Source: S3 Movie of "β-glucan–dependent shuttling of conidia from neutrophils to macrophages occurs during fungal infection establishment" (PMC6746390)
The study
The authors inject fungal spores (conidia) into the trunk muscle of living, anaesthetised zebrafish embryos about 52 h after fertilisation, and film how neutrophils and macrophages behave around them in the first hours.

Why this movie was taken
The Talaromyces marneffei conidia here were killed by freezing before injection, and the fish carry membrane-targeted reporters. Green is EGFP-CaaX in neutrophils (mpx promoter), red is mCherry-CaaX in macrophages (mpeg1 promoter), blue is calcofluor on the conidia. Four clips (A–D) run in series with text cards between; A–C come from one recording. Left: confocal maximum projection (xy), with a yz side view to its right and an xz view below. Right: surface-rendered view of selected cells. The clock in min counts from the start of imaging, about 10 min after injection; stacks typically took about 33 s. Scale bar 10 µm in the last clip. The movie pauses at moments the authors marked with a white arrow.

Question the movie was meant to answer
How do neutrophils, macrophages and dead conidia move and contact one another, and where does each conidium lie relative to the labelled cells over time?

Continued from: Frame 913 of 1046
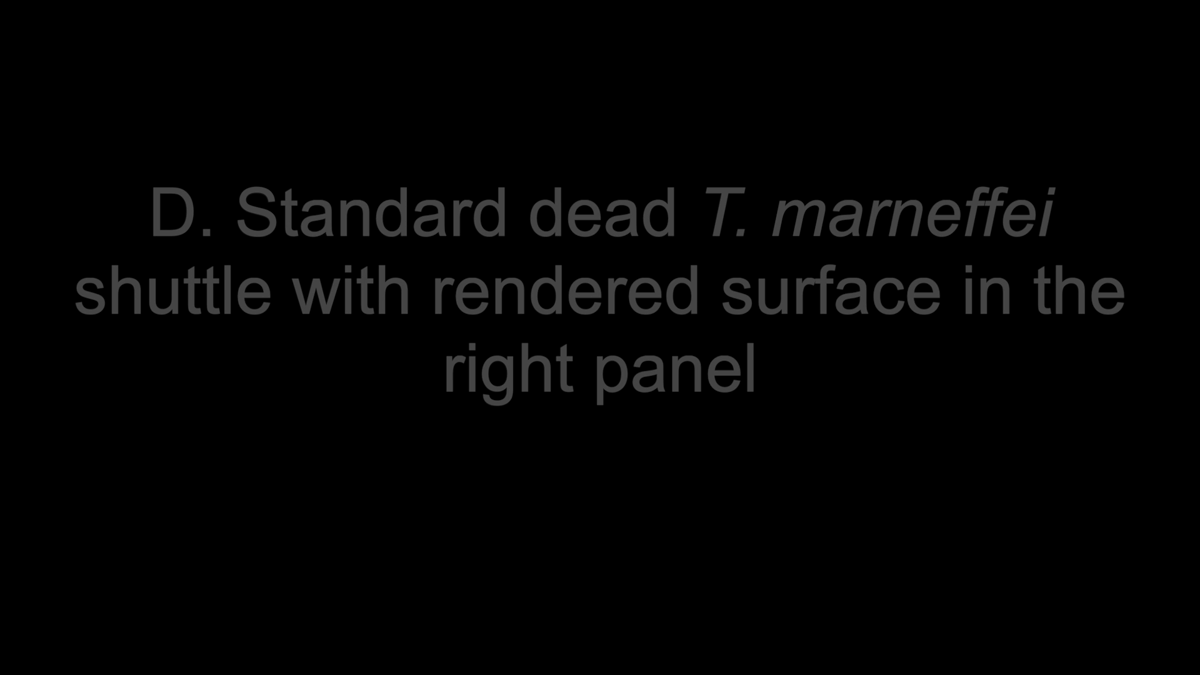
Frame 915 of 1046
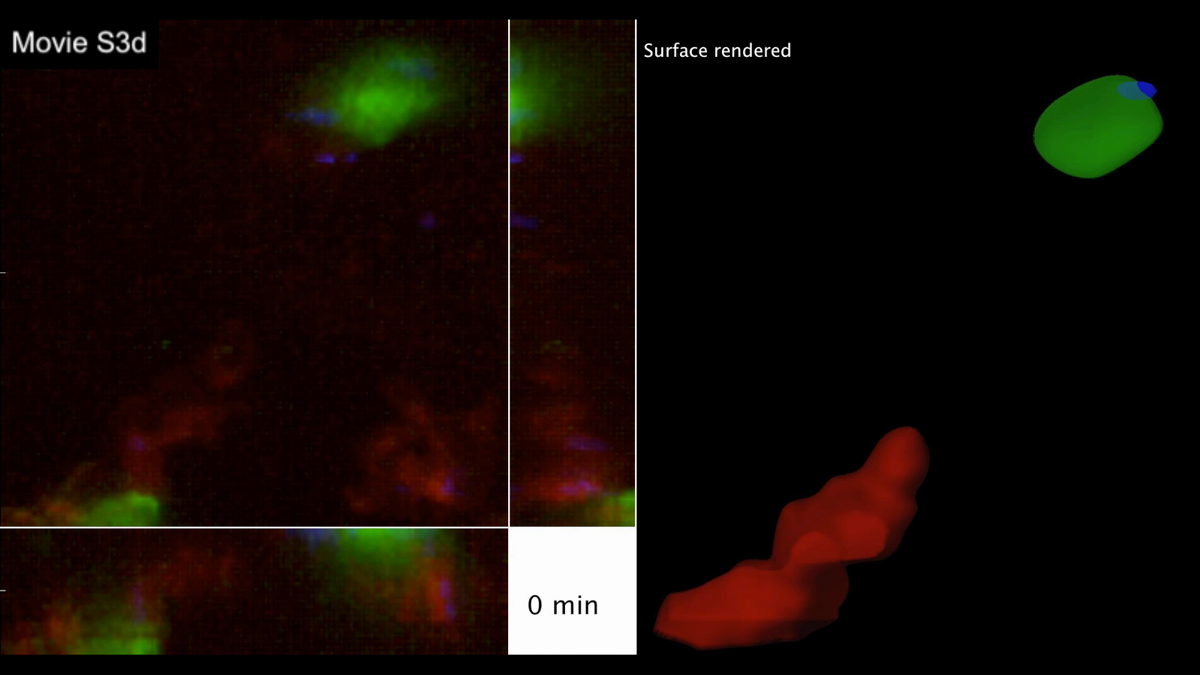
A neutrophil already carries a dead conidium as the fourth sequence opens, well before any contact with the macrophage selected as its partner. The rendering sets the spore at the neutrophil's margin, partly protruding, so it could be engulfed or only bound. A gap wider than the neutrophil separates the two cells, so the loaded cell will probably have to migrate, or the macrophage extend, before any exchange.

The neutrophil looks rounded, without the narrow tail of the second and third donors. It may be pausing or unpolarised, but it lies at the limit of the imaged depth and may be cut off, so the rear-release idea cannot be tested yet.

The macrophage is elongated, with one end pointing roughly toward the neutrophil. Calcofluor also coincides with its membrane near the other end, where a second neutrophil lies close by or touching, so it may already hold a spore. A few conidia near the loaded neutrophil remain without clear phagocyte membrane.

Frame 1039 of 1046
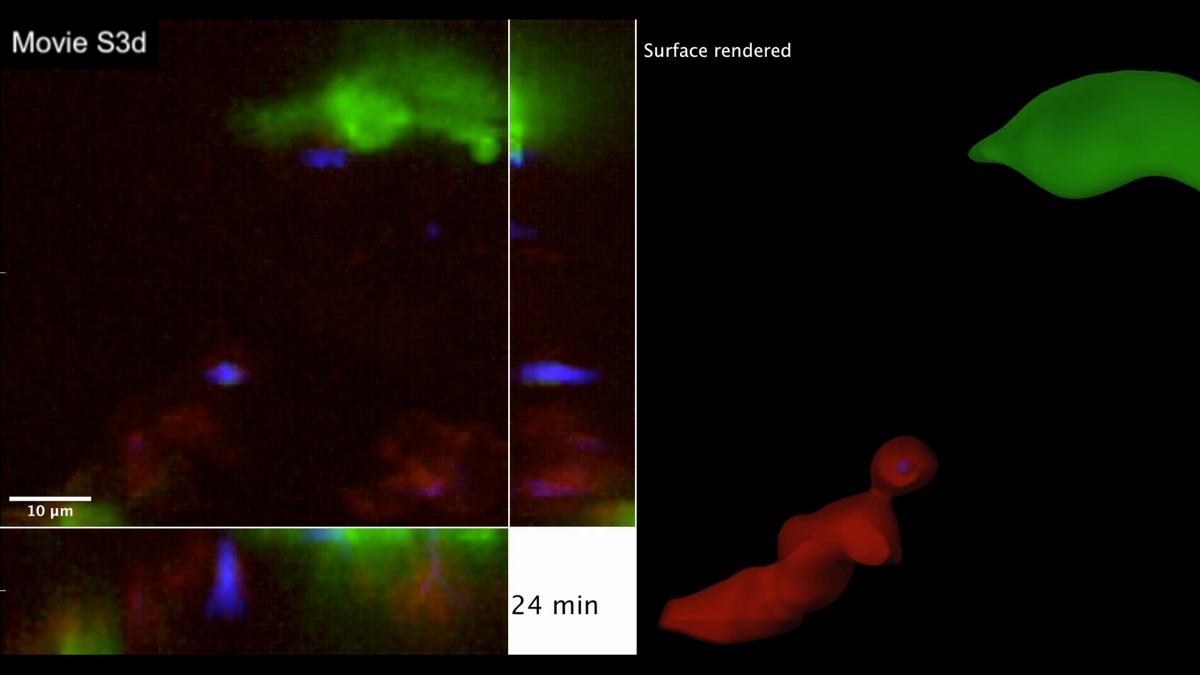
A neutrophil passes a fourth dead conidium to a macrophage, and here the macrophage reaches out for it. By 6 min the neutrophil has polarised and crawled some 25 µm toward the macrophage, with the spore at its rear, and by 9 min the two overlap. By 12 min, the arrowed moment, the neutrophil has turned back past its own spore, its centre moving about 17 µm while the spore shifts only some 4–5 µm. The spore sits at a tapering corner trailing fine EGFP-CaaX strands, perhaps retraction fibres, and meets an extended macrophage process. At 15 min it lies at the process tip, still touching the neutrophil but with most of its EGFP overlap gone, so the decisive step falls at 12–15 min.

By 18 min the donor is over 30 µm away, trailing a long thin fibre. Faint raw macrophage membrane then forms a bulb around or beside the spore, which moves about 5 µm nearer the cell body, as if the process had shortened with its cargo; by 24 min the rendered bulb is necked.

This supports release from the rear. The abrupt EGFP loss favours expulsion, though a weak trace, up to about twice that on other spores, remains after the donor leaves. All four chosen exchanges run from neutrophil to macrophage, so live-spore activity is not required.

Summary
Neutrophils and macrophages share the early response to fungal spores in the embryo's muscle. Motile neutrophils collect dead conidia, and macrophages nearby receive some of them.

In clip A a neutrophil holds two spores by 9 min. A macrophage migrates in, meets the neutrophil's loaded rear with a process at 18 min, and has parted from it by 21 min, each cell with a spore. In B and C neutrophils are loaded from the start. They crawl to nearly stationary macrophages by 6 min with the spore at the rear. In B the neutrophil lets go between 12 and 15 min, and macrophage membrane covers the spore by about 21–24 min. In C the spore is anchored at a macrophage process by about 12 min and the donor leaves after 24 min. Both macrophages still hold it at the end (30 and 36 min). In D the cells meet by 9 min, a macrophage process meets the spore at 12 min, and the donor is over 30 µm away by 18 min.

The donors stay motile, so their death is an unlikely cause. Local expulsion followed by fresh phagocytosis fits B best and perhaps A and D; macrophage nibbling remains possible, especially in C.

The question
Partly answered. Neutrophils move most; macrophages mainly extend or reshape processes, although the recipient in A also migrates, and dead conidia shift with the cells. In four exchanges the spore goes from neutrophil to macrophage at a contact: A (frames 181–307), B (407–553), C (651–817) and D (915–1039). The direction is clear, and the spore's death shows that fungal activity is not required.

Where each spore lies at the moment of transfer is less clear. Axial blur, faint macrophage membrane in C and D, and reliance on rendering leave enclosure uncertain, and the three-minute steps could hide a brief free stage. In B the spore lies at the macrophage's margin after the neutrophil has let go. The clips are selected and three come from one recording. A companion movie shows live spores passing in the same direction, but chosen examples cannot give frequencies or a live–dead difference.

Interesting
1. Neutrophils in all four clips carry the spore at the rear while crawling, although in D the neutrophil turns round its spore just before the hand-over. The uropod may be where cargo is exposed or released. I am fairly confident of the position, but not that it causes release. Faster imaging with uropod and phagosome markers, plus myosin II inhibition in neutrophils, would test this.

2. The spore in C keeps a patch of EGFP-CaaX signal for at least 12 min as the neutrophil leaves, fading from about three to about two times that on other spores relative to calcofluor. Those in A and B show none, and D a weak trace. Neutrophils may release spores by more than one route, expulsion or nibbling. Confidence is moderate for the signal in C and low for the cause, because a thin membrane remnant in the others could go unseen. Correlative electron microscopy, or a neutrophil phagosome-membrane reporter, could separate the routes.

3. Contact does not empty a neutrophil indiscriminately: the donor in A keeps one of its two spores and soon overlaps another. Transfer may depend on whether a phagosome is sealed or the wall is exposed. Confidence is moderate for the retention and low for the cause. A pH-sensitive spore label, and beads with or without β-glucan, would test it.

